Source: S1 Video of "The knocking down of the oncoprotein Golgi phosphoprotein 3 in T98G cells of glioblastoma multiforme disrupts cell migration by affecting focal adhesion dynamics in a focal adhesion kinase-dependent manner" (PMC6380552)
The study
The authors use T98G cells, a human glioblastoma multiforme line, and stably lower the Golgi phosphoprotein GOLPH3 with a short hairpin RNA delivered by lentivirus. They then examine cell shape, movement and adhesion to the substrate.

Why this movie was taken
It is part of the time-lapse wound assay used to follow individual cells. A confluent layer in a glass-bottom dish was scratched once with a sterile pipette tip, debris was washed out, and regular medium was added. Left panel, labelled shLuc: control cells expressing a hairpin against firefly luciferase. Right panel, labelled shGOLPH3: cells expressing a hairpin against GOLPH3. Imaging is phase contrast with a 5x objective; there is no fluorescent marker, and grey levels do not report any protein. Images were taken every 5 min; the printed clock runs from 0.0 to 24.1 h. No scale bar is visible in the two frames checked.

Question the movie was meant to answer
How do cells of each type move and change shape after the layer is wounded, and do the two types differ?

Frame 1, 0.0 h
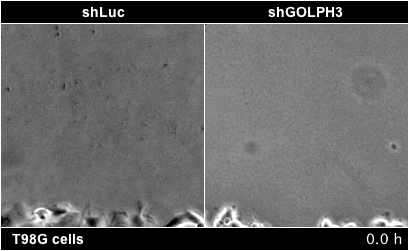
T98G glioblastoma cells at the margin of a scratched layer have lost their neighbours on one side and now face open glass. Such cells normally respond by polarizing: Rac- and Arp2/3-driven actin assembly pushes out a lamellipodium, integrin adhesions grip the substrate, and myosin II pulls the body forward and releases the rear. Glioma cells bind each other loosely, so they often leave as individuals rather than as a sheet. The Golgi supplies membrane and adhesion receptors to the front. In other cells, GOLPH3 binds PI4P on trans-Golgi membranes and, through MYO18A, couples them to actin, aiding vesicle exit and Golgi orientation toward the wound; it also helps retain glycosyltransferases that modify surface proteins such as integrins. Lowering it could therefore alter protrusion, adhesion or persistence, which the shLuc cells control for.

At 0.0 h neither population has entered the wound: only the margin of each layer is in view, and the glass beyond holds no cells. Bright phase halos mark thick, rounded or retracted cells in both, probably recoiling from the scratch. Some control cells look flatter, with short projections, while the knockdown margin is patchier, but so few cells are visible that this may only reflect how each layer tore.

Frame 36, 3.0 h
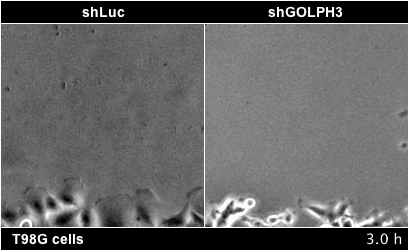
Both populations have begun to move into the wound, but in different shapes. The control cells polarize within the first hour: they push broad, thin, fan-shaped lamellipodia onto the glass and hold them, and the cell bodies follow, mostly still beside their neighbours. Lasting fans imply that branched actin assembly is matched by new adhesions that resist retraction.

The GOLPH3-depleted cells are active too, but they stay thick and narrow. One reaches out sideways near 1.0 h and has pulled back by 1.5 h; another elongates from a clump toward the wound with only a small front, then tapers to a spindle by 3.0 h. Their halos persist while most control cells flatten, so recoil from the scratch no longer explains them well. Protrusions are probably poorly anchored, perhaps because fewer or altered integrins reach the surface, though excess contractility or the sparser margin could also contribute. The few rounded cells could be detaching or dividing; the controls have one too.

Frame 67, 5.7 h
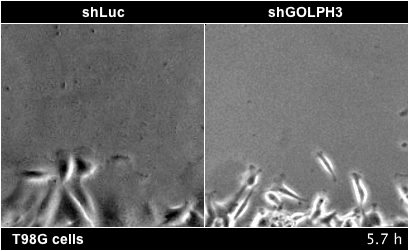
The control cells now advance as a loosely linked group, while GOLPH3-depleted cells leave their margin one by one. Control leaders keep renewing broad lamellipodia, and the cells behind stretch into long bodies converging on them, so traction at the front is probably passed back through cell contacts. One very flat control cell carries its ruffling edge forward throughout, although a leader beside the group swings sideways.

A depleted cell stands alone by 3.9 h and lies parallel to the margin at 4.3 h. Within about 5 min it then shrinks to roughly half its outline, becomes a small sphere near 4.6 h, and by 4.8 h has stretched out again without dividing, now pointing into the wound. So quick a return argues against mitosis and suggests adhesions that fail under myosin tension and re-form readily. The cell shortens into several small prongs at 5.2 h and is a slanted spindle at 5.7 h. Competing small fronts probably replace one stable front, consistent with weak Golgi-directed polarity, though lost neighbour contact could do the same. Such spindles still reach about as far as the control front, so the weak anchorage suggested earlier does not prevent useful traction.

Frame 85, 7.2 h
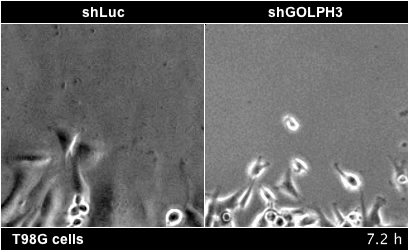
The GOLPH3-depleted cells are now moving with little spreading. The lone spindle contracts into a compact, bright body by 6.0 h, re-extends along a new axis by 6.2 h, is compact again by 6.4 h, and still travels farther into the wound than any neighbour. A second cell breaks away from the margin nearly round at 5.9 h, then moves and sprouts short prongs without dividing, so a rounded shape need not mean detachment or mitosis here. Small, short-lived adhesions probably give enough grip for movement but too little to hold a lamella or a direction. One depleted cell near the margin does flatten into a triangle, so spreading is not abolished.

Control leaders keep their flat fronts and edge forward more steadily. Behind them, a spread cell rounds up by 6.2 h, stays spherical until 6.7 h and breaks straight into three lobes at 6.8 h, seen as about three small bodies from 6.9 h. Half an hour as a smooth sphere followed by a single three-way cleavage suits mitosis, perhaps multipolar in this aneuploid line, but apoptotic fragmentation is possible; respreading would favour division.

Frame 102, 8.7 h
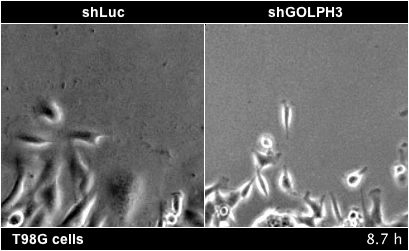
The control cells complete division and rejoin the advancing layer. Of the small bodies seen at 7.2 h, one flattens against its neighbours by 7.6 h, another merges back into the body beside it between 7.3 and 7.6 h, and a large elongated spindle lies there by 8.2 h. Respreading favours mitosis over apoptosis, and the merging lobe suggests that one cleavage failed, although a rounded cell touching the cluster leaves the final count uncertain. A second control cell splits in two at 7.9 h; one daughter has lengthened by 8.7 h while its sister stays round. Daughters probably rebuild adhesions quickly as mitotic rounding ends.

At the front, one control leader parts from the group and moves ahead behind a curved edge, while another loses its fan and narrows into a sideways spindle. Control fronts are therefore less lasting, and the group looser, than I suggested.

The depleted pioneer alternates between spindle and compact forms, slips back briefly, and gains little ground. Another turns its prong from one side to the other almost in place, as if no front wins. Yet a nearly round cell moves steadily onto a flatter neighbour, so depletion does not abolish persistence in every cell.

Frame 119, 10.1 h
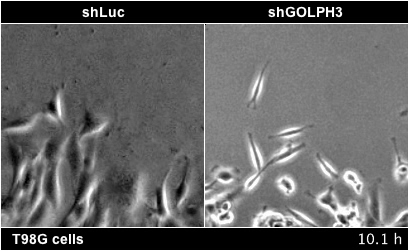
The GOLPH3-depleted cells mostly take elongated spindle forms without broad lamellae, and hold them unsteadily. The pioneer shortens into a compact body by 9.2 h, puts out three prongs at 9.6 h, then resolves them into one axis by 9.9 h and moves deeper into the wound. Its fronts probably compete until one prevails, so depletion seems to leave the ability to polarize but not to spread the front. The nearly round cell on its neighbour becomes a sideways spindle by 8.9 h, but at 9.7 h it snaps toward one tip as a small bright body and re-extends within about 5 min, as if its rear lost grip while the front held. Another depleted cell is a sphere by 9.3 h, with a dark bar, probably the metaphase plate, shortly before it splits into two lobes at about 10.0 h, so depleted cells can divide.

The control leader that had narrowed sideways rebuilds a fan by 9.9 h, so that collapse was temporary. The separated leader pivots toward the wound while regaining apparent contact with a neighbour. Behind them, another control cell divides at 8.9 h; one daughter lengthens by 9.5 h, while its sister stays round until after 9.6 h, again showing uneven recovery of adhesion.

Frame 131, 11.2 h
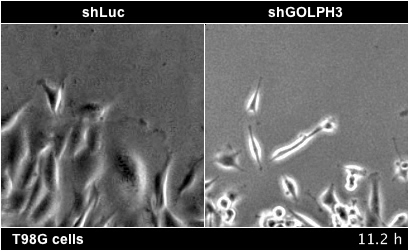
The control cells keep exchanging positions at a loose front while their flattest member advances. This cell carries a thin, ruffling margin well ahead of its body, and the body follows deeper into the wound, as expected if new adhesions hold the lamella while myosin pulls the nucleus and rear up behind. The separated leader releases its rear from the group and by 11.2 h has forked into two forward points; the other leader flattens sideways again, so its rebuilt fan was also temporary.

The GOLPH3-depleted pioneer stretches until about 10.8 h, then shortens and ends slightly farther back, suggesting that its leading prong lost its grip. A sideways spindle meets the slanted cells by 10.7 h and contracts into a bright head at their tip, forming a chain; the chain's far end pulls in. Another depleted cell spreads into a multi-pointed shape, again showing residual adhesion. The dividing cell forms two round bodies by 10.7 h, but an adjoining spindle obscures which later body is a daughter.

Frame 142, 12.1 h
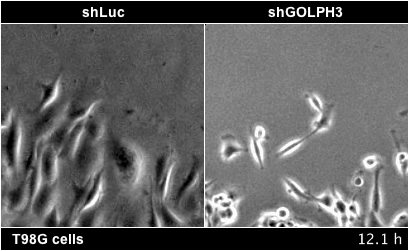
The GOLPH3-depleted cells keep changing partners and lose ground as often as they gain it. The pioneer stays a spindle until 12.0 h but slips back toward the cell behind it, then collapses within minutes into a bright, round body at that cell's tip. So fast a collapse fits sudden loss of front adhesions under myosin tension, though early mitotic rounding is possible. Meanwhile the chain's bright head rounds up at 11.4 h, elongates toward the wound by 12.0 h and becomes the new foremost cell, while the cell behind it spreads and stays linked by a thin process to the trailing spindle. The multi-pointed cell now has a small fan and a tail, so GOLPH3 loss does not exclude fan-like fronts in every cell.

The control cells change more gradually. The forked leader favours one point and gains slightly, the sideways leader turns obliquely toward the wound, and a thin, spread cell moves up between them. The flattest cell edges forward behind its persistent lamella.

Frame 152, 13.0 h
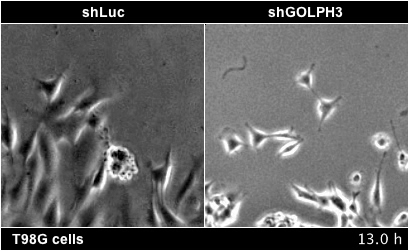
The flattest control cell abruptly fails after hours of steady spreading. It keeps its flat form to 12.4 h, narrows from about 12.6 h, then between 12.8 and 13.0 h collapses into a thick, blebbed mass with a granular strand running back to the group. This is probably cell death, with myosin contraction tearing the cortex from the membrane as adhesions give way. Mitotic rounding is usually smoother and without such a strand; later respreading would argue against death. The other control cells hold their loose front, and the forked leader narrows by 12.3 h, then forks again.

The GOLPH3-depleted pioneer recovers from its collapse: it reaches sideways by 12.3 h and becomes a long, undivided spindle by 12.6 h, so the rounding was not mitotic. The trailing spindle lets go of the chain by 12.7 h, and the foremost cell moves deeper, still joined by a thread to the cell behind. Both become compact and pronged, so release and advance still occur without broad lamellae.

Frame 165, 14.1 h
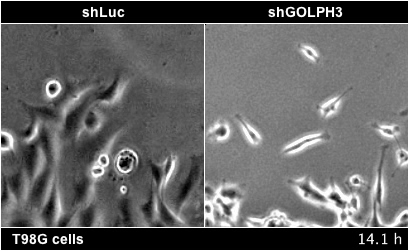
The control cells lose one member to death while others round up to divide. The failed flat cell keeps blebbing until 13.6 h, sheds fragments, breaks its strand and becomes a swollen, granular ball by 13.8 h without respreading, which strengthens the case for apoptosis, perhaps now passing into secondary necrosis. The thick cell beside it rounds by 13.8 h and forms two small bodies by 14.1 h, probably daughters. The forked leader withdraws its points from 13.8 h and is a smooth sphere by 14.1 h, as in mitotic rounding, so its advance stops while the oblique leader moves ahead.

The GOLPH3-depleted foremost cell loses its thread to the cell behind by 13.2 h and elongates into the wound with a long tail. By 13.9 h it snaps into a compact body near its front, then re-extends obliquely: the rear probably let go under myosin tension while the front held. Freed of its partner, it gains more ground than any neighbour. Two depleted spindles farther back converge and lie side by side.

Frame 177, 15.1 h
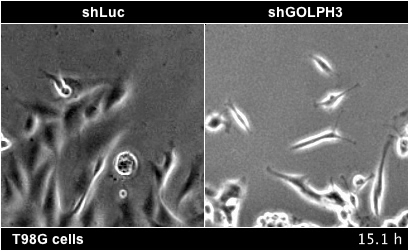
The control leader completes mitosis, confirming the earlier reading. A dark bar, probably the metaphase plate, crosses the sphere at 14.4 h, two round bodies follow by 14.6 h, and by 15.1 h one daughter has stretched out a process while its sister stays round. The pair behind it also proves to be daughters: one lengthens by 14.4 h, the other only by 15.0 h, and they lie end to end as spindles, perhaps guided by neighbours. The oblique leader broadens into a curved front without clear net advance. The swollen dead cell never respreads.

The foremost GOLPH3-depleted cell lengthens until 14.6 h, then by 14.8 h contracts toward its rear, losing ground. This time the front probably let go, so grip at either end seems unreliable. Behind it, the two spindles that converged earlier remain packed together so closely that they share one outline, from which two thin prongs diverge; the prongs probably belong to different cells pulling in slightly different directions, and the pair barely advances. A margin cell steadily pushes out a long process. At the margin itself a clump bulges with round blebs, either from a dying cell or from several rounded cells piled together.

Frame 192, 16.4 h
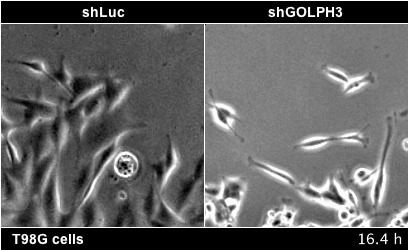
The control cells restore their front as mitotic daughters respread. The leader's second daughter stays round until 15.6 h, more than an hour after division, then flattens from 15.8 h into a pointed cell, while its sister moves away trailing a thin process to the group. Behind them, another rounded control cell has split, and both its daughters lengthen from about 15.6 h. The oblique leader keeps remodelling its broad edge but slips back slightly, so a lamella alone does not guarantee advance.

The GOLPH3-depleted cells gain reach mainly by stretching. The second cell moves forward as the foremost draws back, and they touch by 15.8 h and stay together. The two closely packed spindles begin to slide apart end to end: one prong is withdrawn by 15.6 h, a second thick body emerges at the front from about 16.0 h, and only a thin bridge joins the two by 16.4 h. They probably crawl in opposite senses against a weak contact. One margin cell pulls into a long spindle from its clump, and another extends upright into the wound, so anchorage can last. In the blebbed clump, dark-centred bodies and short processes appear by 16.4 h, which suggests several piled-up cells rather than one dying cell.

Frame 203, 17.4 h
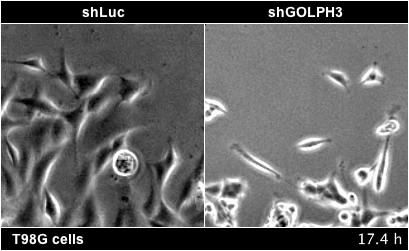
The two packed GOLPH3-depleted spindles part within about 10 min. By 16.6 h the thin bridge between them has gone, leaving a stable spindle and a small round body that lengthens again by 17.0 h and crawls toward the upright cell. The released cell's quick rounding and re-extension, without division, again suggests weak, rapidly remade adhesions, whereas the partner keeps its shape as the tension drops. A round, granular cell arrives beside the crawling cell, and by 17.4 h both overlie the upright cell's process; that cell has drawn in its rear while its long process persists. The foremost pair also separates, one member moving deeper and becoming three-pointed.

The control cells keep their loose continuity. One front cell widens from a spindle into a ruffled fan by 17.4 h and gains ground, probably as branched actin and new adhesions rebuild its lamella. Behind it, a long cell draws into a shorter, thicker body from 17.0 h while keeping a tapered tip among its neighbours, perhaps before mitosis, while the dead cell remains unspread.

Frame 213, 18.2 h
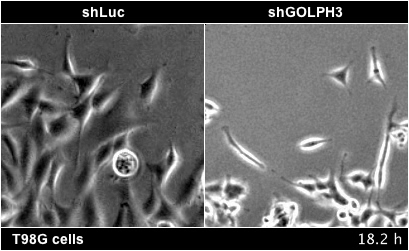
The control layer divides a cell that never fully rounds. The thickened long cell cleaves across its waist within one 5-min interval at 17.5 h, still tapered into its neighbours; one daughter re-elongates and flattens by 17.8 h, and the other spreads below it around a distinct dark nucleus by 18.0 h. Mitotic release of adhesions was probably partial, which would let both daughters respread within half an hour. The front cell leaves the group: it rounds its fan, makes a broad triangular front by 17.8 h, and stands alone facing the wound by 18.2 h.

The GOLPH3-depleted cells repolarize by exchanging prongs rather than widening a front. The three-pronged pioneer commits to one axis, extending a long process into the wound as its body narrows. Its former partner contracts by 17.6 h and has three prongs by 17.8 h, so one front can win in one cell while fronts probably compete in the next. The upright cell's body lengthens into its forward process as the granular cell and the small crawling cell shift to its far side. A different cell, long rounded beside the upright cell's rear, flattens from 17.6 h and sprouts prongs. The long spindle draws its rear away from the margin as a cell there sends out a thin process, so rear release need not involve collapse.

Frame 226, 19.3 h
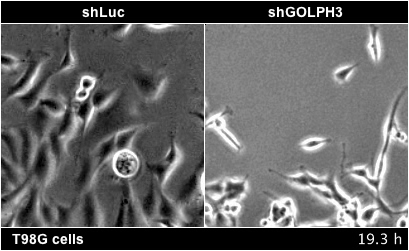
The control cells add another division at their front, and the mother gives up its spread shape within minutes. A flat cell beside the group draws in its edges at 18.6 h and is nearly round by 18.7 h, as adhesions probably disassemble for mitosis. A dark bar, probably the metaphase plate, crosses it at 19.0 h, and by 19.2 h two round daughters have separated roughly along the mother's former long axis. Residual attachments may have oriented the spindle, but in HeLa cells shape sensed during rounding can do this without such attachments [PMC7521479]. The lone front cell keeps remodelling a broad front with little advance.

The GOLPH3-depleted pioneer keeps its single axis and crawls deeper into the wound, while its former partner cycles through a compact body, a spindle and three prongs before tapering to one by 19.3 h, almost in place. Its fronts probably still compete. The long spindle shortens from its rear and meets a rounded neighbour. The pronged cell beside the upright cell's rear contracts at 18.7 h but re-extends by 19.2 h without dividing, again suggesting rapidly remade adhesions, whereas the upright cell's process lengthens steadily.

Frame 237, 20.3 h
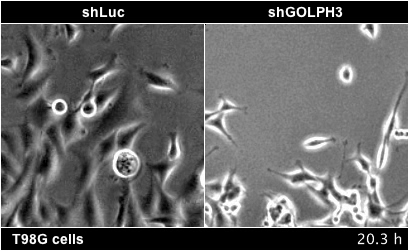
The control cells renew their front through division, and their recovery from mitosis is quick this time. Both daughters at the front start flattening by 19.5 h; by 20.3 h one has stretched a pointed front into the wound and the other trails as a thin spindle. Their adhesions probably re-formed together, unlike the uneven pairs earlier. Behind them, a flat cell becomes a smooth sphere between 19.8 and 20.1 h, and a second rounds by 20.3 h, probably entering mitosis. One control cell pulls its rear free of the group and moves well into the wound, while the lone front cell collapses its broad front into a sideways spindle.

The GOLPH3-depleted pioneer crawls deeper along its axis. Its former partner again cycles through prongs and a spindle to a compact body, almost in place. Two joined cells flatten into multi-pointed shapes, so residual adhesion still permits modest spreading. The upright cell draws in its rear without rounding, showing controlled release.

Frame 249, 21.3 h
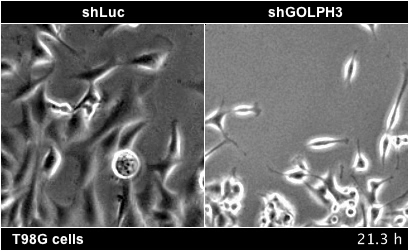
The control cells finish two rounding events and return quickly to spread shapes. One sphere splits into two round bodies by 20.6 h; they stay paired, then lengthen end to end by 21.3 h, confirming mitosis with new adhesions forming soon afterward. The other stays round until 20.6 h, then within about 10 min becomes lobed and elongated, and is angular by 21.3 h. It probably divided too, but crowded neighbours hide the daughters. Another flat cell behind them thickens, perhaps before mitosis.

The lone front cell turns its sideways spindle into a triangle, then throws out a thin, curved lamella by 21.0 h and moves deeper into the wound, its rear reaching the group again. Its lost fan was therefore temporary.

The GOLPH3-depleted cells lose spread area more readily. One of the joined multi-pointed cells narrows from 20.8 h into a spindle and pulls away from its partner, and a small margin cell becomes compact behind one prong. The pioneer's former partner goes from spindle to rounded body and back within about 20 min, suggesting grip that forms and fails quickly.

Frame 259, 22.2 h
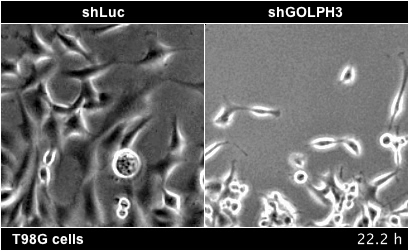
The control cells complete another division and begin a second, and mitosis again outpaces movement. The cell that had thickened rounds by 21.5 h, splits in two by 21.9 h, and its daughters are lengthening end to end by 22.2 h. Below the dead cell, a narrow spindle rounds only around 21.9 h and is two-lobed by 22.2 h, probably dividing after late release of its adhesions. At the front, the earlier compact cells flatten around a rounded gap whose smooth, concave rim suggests actomyosin tension between anchored points. The lone leader draws in its curved lamella yet edges forward, now tapering into thin processes.

The GOLPH3-depleted pioneer leaves the view, while its former partner shortens and re-extends, ending compact and slightly farther back. The separated pair reconnects: the multi-pointed cell pulls in its processes and trails the spindle. The small pronged cell meets another spindle end to end. Two others become spheres, either losing adhesion or entering mitosis; division or re-extension would distinguish these.

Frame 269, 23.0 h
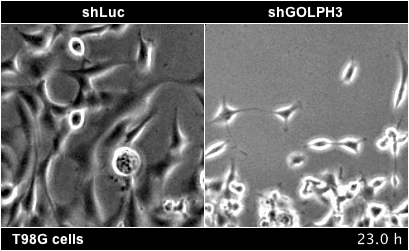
The control cells keep dividing, and their daughters quickly rebuild adhesions. The pair at the left flattens by 22.6 h, and the two-lobed cell below the dead one becomes elongated daughters by 22.8 h, confirming mitosis. An angular cell nearby rounds by 22.6 h and pinches in two by 22.9 h; by 23.0 h both bodies are lobed, so respreading must show whether the daughters survive. Two front cells round by 23.0 h, one shrinking along a thin process, probably entering mitosis. The lone leader draws in its forward processes, slips back slightly, then releases its rear process and turns upright, so it loses its axis while remaining spread.

The GOLPH3-depleted cells divide too. Both spheres stay round for most of an hour; the one at the margin pinches into two bodies at 22.8 h, and the one behind the upright cell shows a dark bar, probably the metaphase plate, at 22.7 h and becomes two bodies by 23.0 h. Their rounding was therefore mitotic rather than a loss of grip, although the bodies turn irregular afterward and their survival is open. The depleted spindle shortens from 22.8 h into a three-pronged cell farther from its partner. The partner re-extends several points, and a lengthening thread still joins them: attachment holds although neither forms a lamella. The pioneer's former partner again cycles almost in place.

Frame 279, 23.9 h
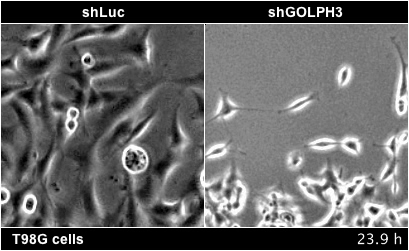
The control cells keep cycling as their front re-forms. The lower rounded front cell shows a dark bar, probably the metaphase plate, at 23.2 h and splits by 23.6 h. Its daughters line up with the thin process the mother had left, so residual attachments or the mother's earlier long axis probably oriented the spindle. The upper one becomes two-lobed at 23.3 h, but only one small round body is distinct by 23.9 h; its sister may have flattened or lie hidden. The earlier pinched pair gives way to an angular, spread shape, so at least one daughter probably survived. Another cell rounds by 23.5 h, while the lone leader rebuilds a broad edge facing open glass.

The GOLPH3-depleted daughters recover differently. Behind the upright cell, the divided sphere remains one compact, two-lobed body that moves to the upright cell's rear by 23.7 h, so its halves have either not separated or are still pressed together. At the margin, a lobe of the other divided sphere elongates among its neighbours, which shows some recovered adhesion. The three-pronged cell resolves into a spindle, and its thread no longer clearly reaches its partner.

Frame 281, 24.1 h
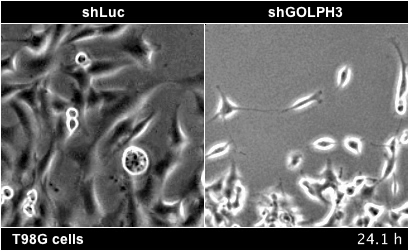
The control cells are still dividing as recording ends. The rounded cell at lower left pinches in two by 24.0 h, and by 24.1 h its lobes are irregular, probably from the cortical blebbing common at cytokinesis. In the front pair, the lower daughter tapers along the old process while its sister stays round. The lone leader exchanges its smooth edge for small points, remodelling without clear advance.

The GOLPH3-depleted cells again lose reach quickly: two spindles touching end to end shorten and part by 24.1 h, as if their weakly held tips let go under tension. The foremost spindle in view forks its tip, while a thread and its tail nearly meet behind it, so that link may persist.

Over the day, control cells spread into a loose layer, whereas depleted cells remain mostly scattered spindles on open glass. That fits weakened adhesion and front spreading with motility preserved, although the sparse starting margin may contribute.

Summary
Wounded T98G cells move by balancing actin-driven protrusion, integrin grip and myosin contraction, while the Golgi probably supplies membrane and receptors to the front. None of these molecules is labelled here. Both margins face empty glass at 0.0 h and send cells out within about 3 h. Control cells spread thin lamellae, lose and rebuild them, and advance as a loose, exchanging group. One flat control cell collapses near 13.0 h and remains a swollen, granular ball. Repeated divisions, from about 7 h to the end, add daughters that respread, and by 24.1 h flat cells occupy most of the control view. GOLPH3-depleted cells leave mainly one by one as narrow spindles. They cycle between spindle, compact and pronged forms, some rounding and re-extending within 5–15 min (4.6 and 9.7 h), and form few, small fans. At least three divide (10.0, 22.8 and 23.0 h). Their pioneer reaches as far as the control front by 10.1 h, and one leaves the view by 22.2 h, but most of the glass stays open.

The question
The movie answers partly. The two types clearly differ in shape: control cells flatten and renew broad fronts, whereas depleted cells stay thick and narrow, with thin, quickly exchanged prongs (5.2, 9.6 and 17.8 h). Both move. Depleted cells can travel deep into the wound (10.1 and 20.3 h), but many reverse or remodel almost in place, so lower persistence is likely but unmeasured. Estimated cell cover, read from image texture and including halos, is similar at 8.7 h (about 24% control, 21% depleted) but 63% against 39% at 24.1 h, although division contributes and the depleted margin began sparser. Weak adhesion fits the repeated collapses. In the companion vinculin movie, the control cell carries many streak-like adhesions across its base, while the depleted one is narrow with mostly diffuse and punctate signal; that is one cell of each. Altered polarity or excess contractility could also contribute. One field per type, without a rescue, cannot establish cause.

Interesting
1. Control cells divide repeatedly, whereas only three or four depleted divisions are resolved. In separate work, lowering GOLPH3 reduced T98G proliferation [PMC7700535], so wound filling may partly reflect cell number. Fewer cells in view and crowding make the difference here uncertain. Test by tracking histone-labelled nuclei at matched densities, with a division blocker and hairpin-resistant GOLPH3.

2. Depleted cells exchange several prongs until one wins (9.6–9.9 h, 17.5–19.3 h). This could reflect short-lived adhesions or poor Golgi orientation. The behaviour is clear; the cause is not. Image paxillin and a Golgi marker together, then vary fibronectin density: denser matrix should stabilize prongs if adhesion is limiting.

3. A long thread links depleted cells (23.0 h, nearly reaching at 24.1 h). It lengthens as one cell moves away from the other's process after 22 h. It may be a retraction fibre left by separation, or a membrane bridge that transmits tension. I favour the former with low confidence. Membrane and actin labels, dye transfer and laser cutting would distinguish them.

